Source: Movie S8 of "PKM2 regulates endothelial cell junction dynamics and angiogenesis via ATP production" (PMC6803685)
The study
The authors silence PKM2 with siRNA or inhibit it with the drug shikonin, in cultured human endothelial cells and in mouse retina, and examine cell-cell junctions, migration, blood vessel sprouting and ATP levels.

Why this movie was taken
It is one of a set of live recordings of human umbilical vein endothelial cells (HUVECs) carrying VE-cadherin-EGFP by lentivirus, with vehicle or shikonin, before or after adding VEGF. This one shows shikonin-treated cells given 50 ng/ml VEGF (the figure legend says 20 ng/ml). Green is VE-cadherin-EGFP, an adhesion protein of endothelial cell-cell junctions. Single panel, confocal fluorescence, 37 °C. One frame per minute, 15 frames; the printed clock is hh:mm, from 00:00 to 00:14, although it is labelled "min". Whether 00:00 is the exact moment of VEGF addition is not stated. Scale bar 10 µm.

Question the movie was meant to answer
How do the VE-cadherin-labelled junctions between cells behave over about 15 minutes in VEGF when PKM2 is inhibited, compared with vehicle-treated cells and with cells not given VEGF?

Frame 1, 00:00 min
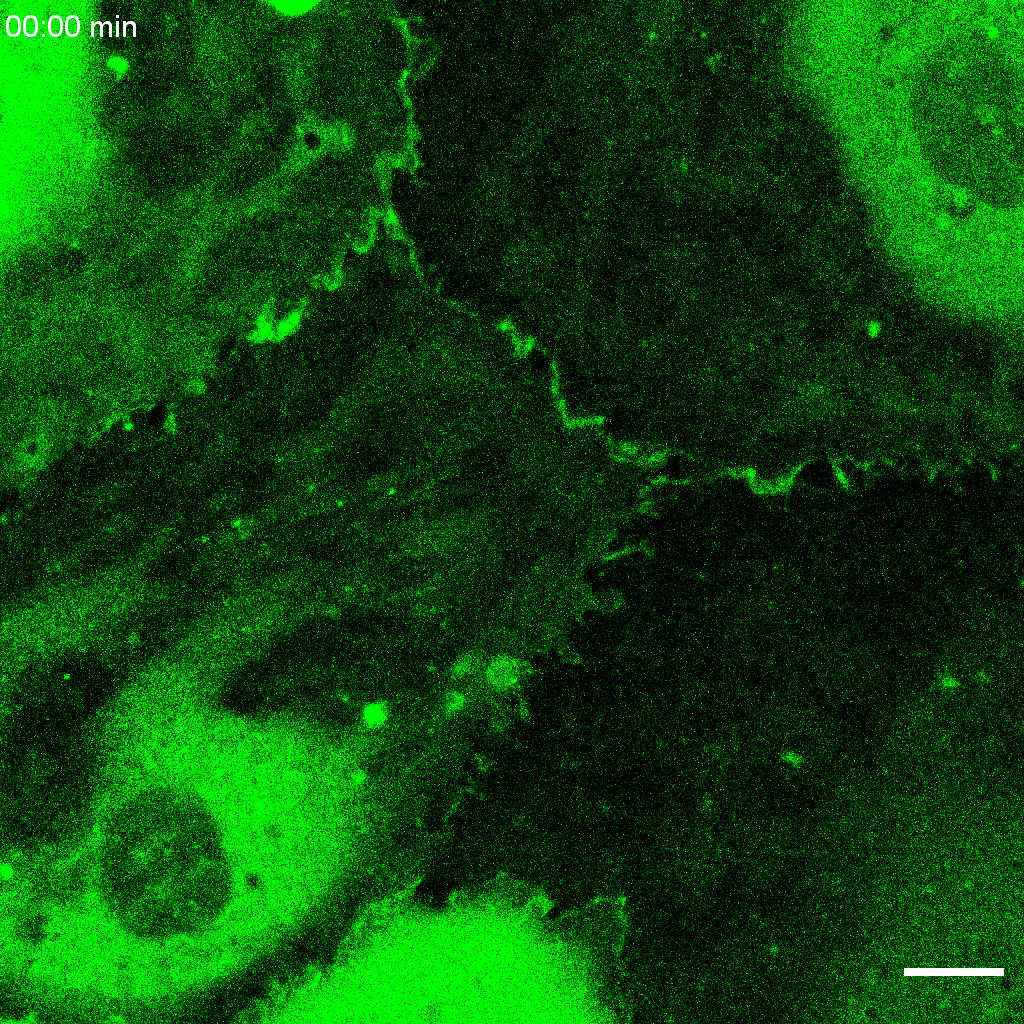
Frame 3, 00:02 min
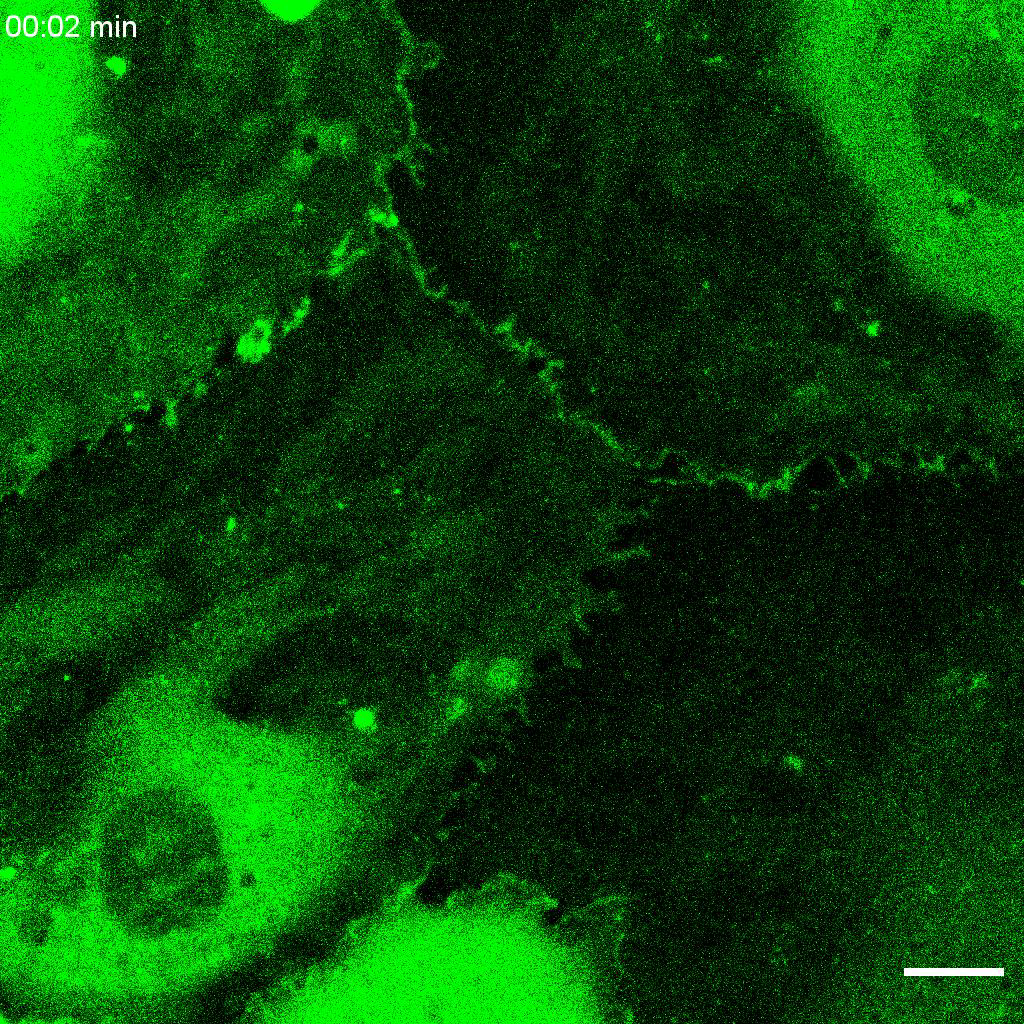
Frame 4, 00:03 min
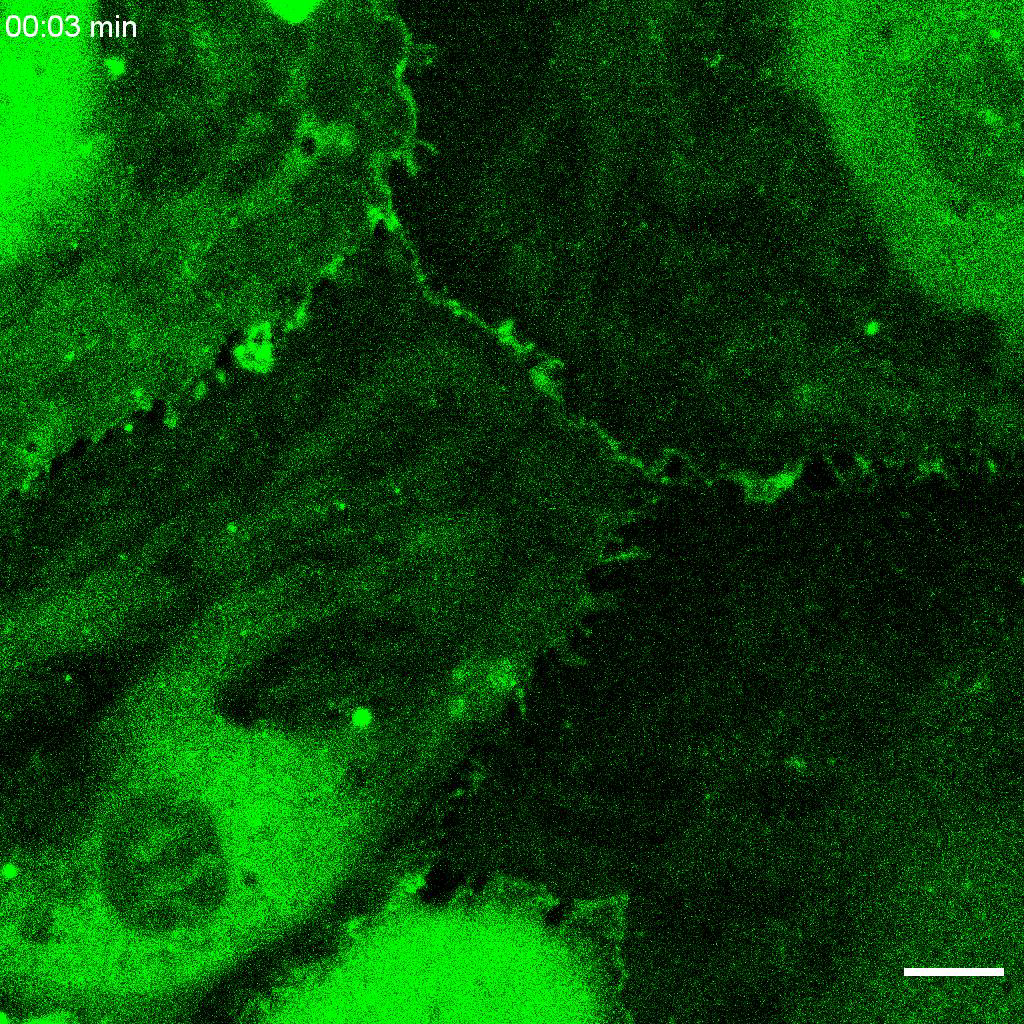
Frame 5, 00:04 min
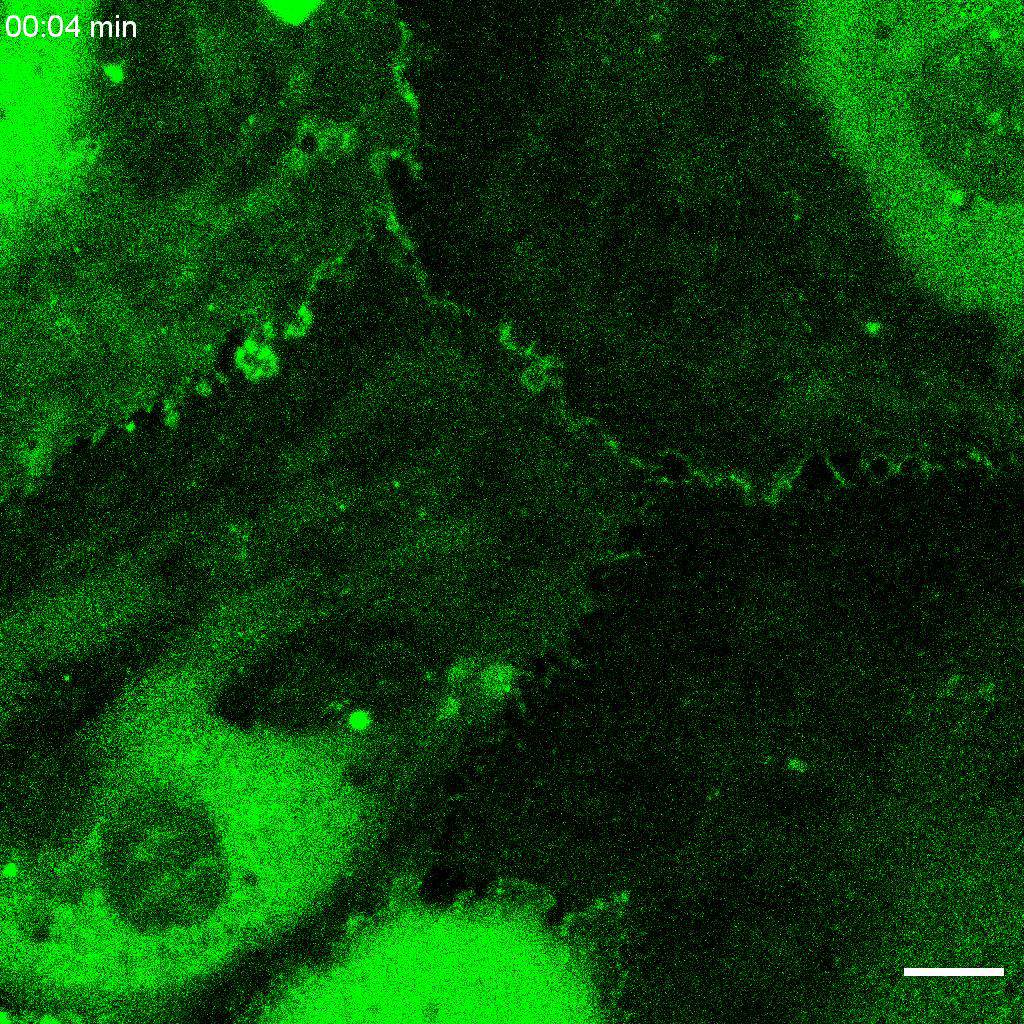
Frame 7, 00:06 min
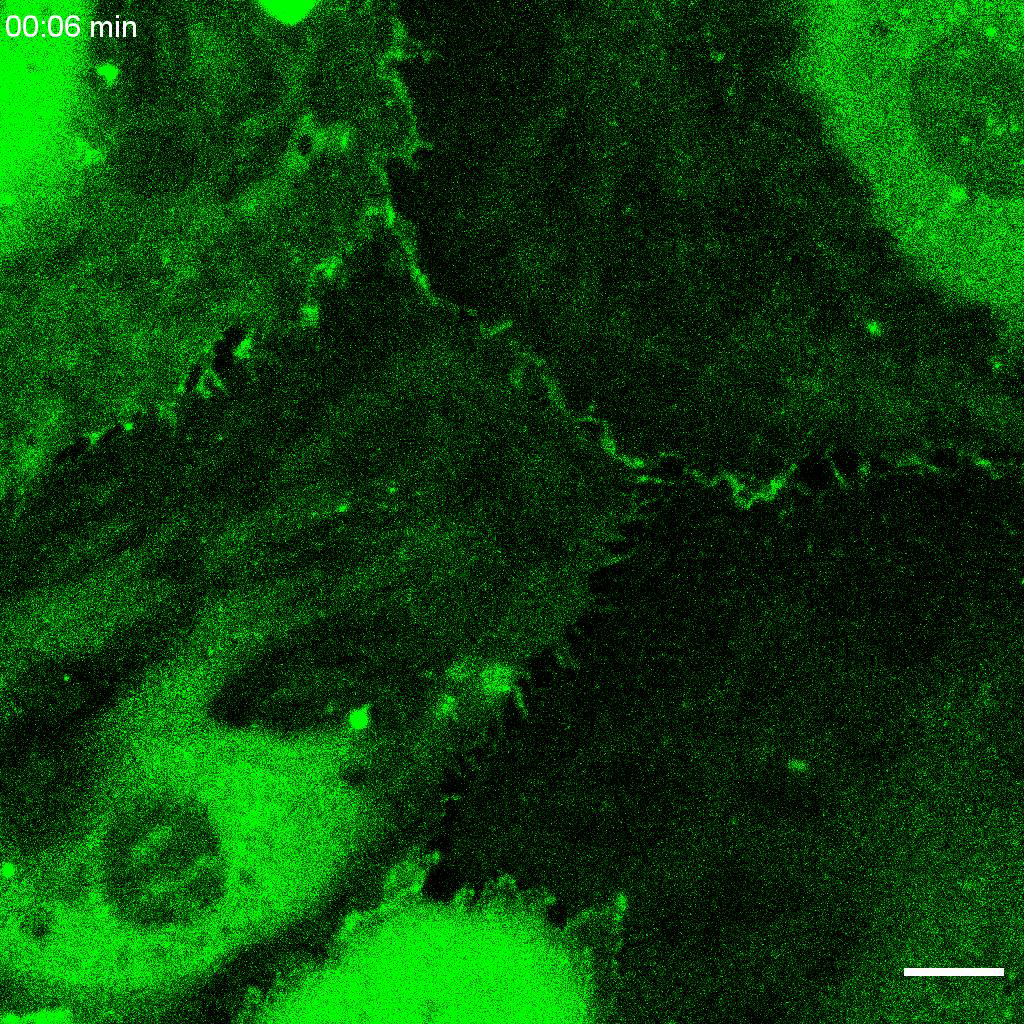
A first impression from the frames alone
Fingers, notches and dark spaces concentrate around one cell, the dimmest in the field. Seen: the lower-right cell meets three neighbours, and all three contacts are fingered, notched or perforated for much of the movie. The central cell's seam with the upper-right cell stays mostly continuous, although the upper-left border does open one isolated space. The notes treat these borders one by one and do not point out that they share one cell. Inference: the defects could come from a property of that cell, such as high contractility, a strong VEGF or shikonin response, or little total VE-cadherin, instead of from independent events at each border. Main alternative: its weak reporter hides thin membrane, so intact overlaps look like gaps.

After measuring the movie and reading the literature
Deepest junction holes surround one dim cell
In this one movie the darkest holes between cells do lie mostly on the three borders of the dim lower-right cell, but shallower notches do not, the pattern is not seen in a recording of the same field without VEGF, and one field cannot say whether the cell itself is the cause.

Endothelial cells meet along seams of VE-cadherin that can be smooth lines or rows of fingers with holes between them. The first reader noticed that, in shikonin plus VEGF, fingers and holes gathered around one dim cell and suggested that the cell was responsible. The tests that would show a cause (membrane dye or tracer, total VE-cadherin, active myosin, many cells) cannot be run on these movies.

What is seen: all three borders of the lower-right cell carry fingers, notches or dark spaces. Its border lamella is the dimmest, yet its largest holes are far darker than the cell, 1-3 grey levels against 22. Dim labelling alone does not easily explain these, although very thin membrane is possible.

Whether holes cluster depends on how deep a hole must be. Counting only deep ones, the three lower-right borders rank first, second and third of six (3.9, 2.9 and 2.1 per 100 µm; others 1.0 or less; p=0.05, the lowest obtainable). Counting shallow ones too, the upper-left to central border, which does not touch this cell, reaches 7.8 against 8.6 on the upper-right to lower-right border, and clustering is no longer significant (p=0.10-0.15). The cell was also chosen because it looked worst, so even p=0.05 is generous. Artificial holes were recovered unevenly, from 9/30 to 42/50 per border.

Movie S7 shows the same field without VEGF (image match 0.85, against 0.41 and 0.37 for other fields). There the lower-right cell never ranks above the central cell, and its upper-right border starts as an unbroken line. This argues against a permanent defect of the cell, but weakly: S7 has a raised dark level and recovered only 18/40 artificial holes on that border. A response appearing only with VEGF is not excluded. The central to lower-right seam is the most perforated in both movies, and belongs to both cells.

My best reading is ordinary discontinuous junctions varying from border to border, with one dim cell owning the two most perforated (about 60%). A cell-specific property and hidden thin membrane each keep about 20%.

The source paper already reports more gaps with shikonin, mostly after VEGFA, counted per junction, and its Fig. 7A appears to show the central to lower-right seam. Similar short-lived fingers, unbalanced pulling and uneven VEGFR2 are known in endothelial cells. What remains new is one unreplicated grouping by cell: a lead, not a finding.

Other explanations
1. A property of the LR cell (contractility, VEGF response, low total VE-cadherin), about 20%. For: deep voids rank LR borders 1-3 of 6 in S8; a response switched on by VEGF would also fit its absence in S7. Against: post-hoc choice of cell, six borders, LR not ahead of central in S7, no force, actin or total VE-cadherin data.

2. Dim reporter hides thin membrane, about 20%. For: dimmer flank goes with more voids in S8, but not significantly (rho -0.37 to -0.52, p=0.29-0.47). Fingers seem, by eye, to point from brighter into dimmer cells. Against: large voids drop to 5-12% of LR's own lamella; S7 shows no consistent relation (rho -0.14 to 0.54, p 0.27 or more). Membrane below confocal resolution is not excluded.

3. A property of the central cell or the central-LR seam: fits S7 as well as or better than LR, but not the deep-void ranking in S8. Included in the best explanation's border-by-border variation.

4. Drift, bleaching or splicing: not supported.

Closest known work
NEAREST: PMC6803685 (source, opened): same fingers and gaps after shikonin plus VEGF, scored per junction. Left as new: only the grouping of the deepest gaps on one cell's borders, in 1 field.

PMC2845098 (opened): HUVEC discontinuous junctions orthogonal to the border, changing within minutes, usually when one edge retracts and leaves a finger; clustered where stress fibres converge. Same structures; differs in TNF-alpha and no per-cell score in the passages read.

PMC4947187 (opened): junctions moved by unbalanced actomyosin pulling between two cells. Possible mechanism; no gap count by cell in the passages read.

PMC5738342 (opened): only some HUVECs have high VEGFR2 and elongate with VEGF; low relative VE-cadherin triggers junctional lamellipodia. Makes cell-specific responses plausible; differs in hours and readout.

PMC7815704, PMC12454053: search results only.

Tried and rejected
Absolute thresholds of 10-12 grey levels: rejected because they fired 9-37 times per 100 µm inside the LR cell, so dimness alone would create clustering. Replaced by thresholds relative to the local dimmer flank, with interior controls and injected holes. The injections of a check were too lenient (they ignored minimum area); a check gives lower recoveries, which are the ones to use. My first conclusion, no significant clustering, held only at the 55% threshold; stricter thresholds reversed it in S8. S6 counts per border were not relied on: fixed lines over moving junctions gave large areas on some seams.

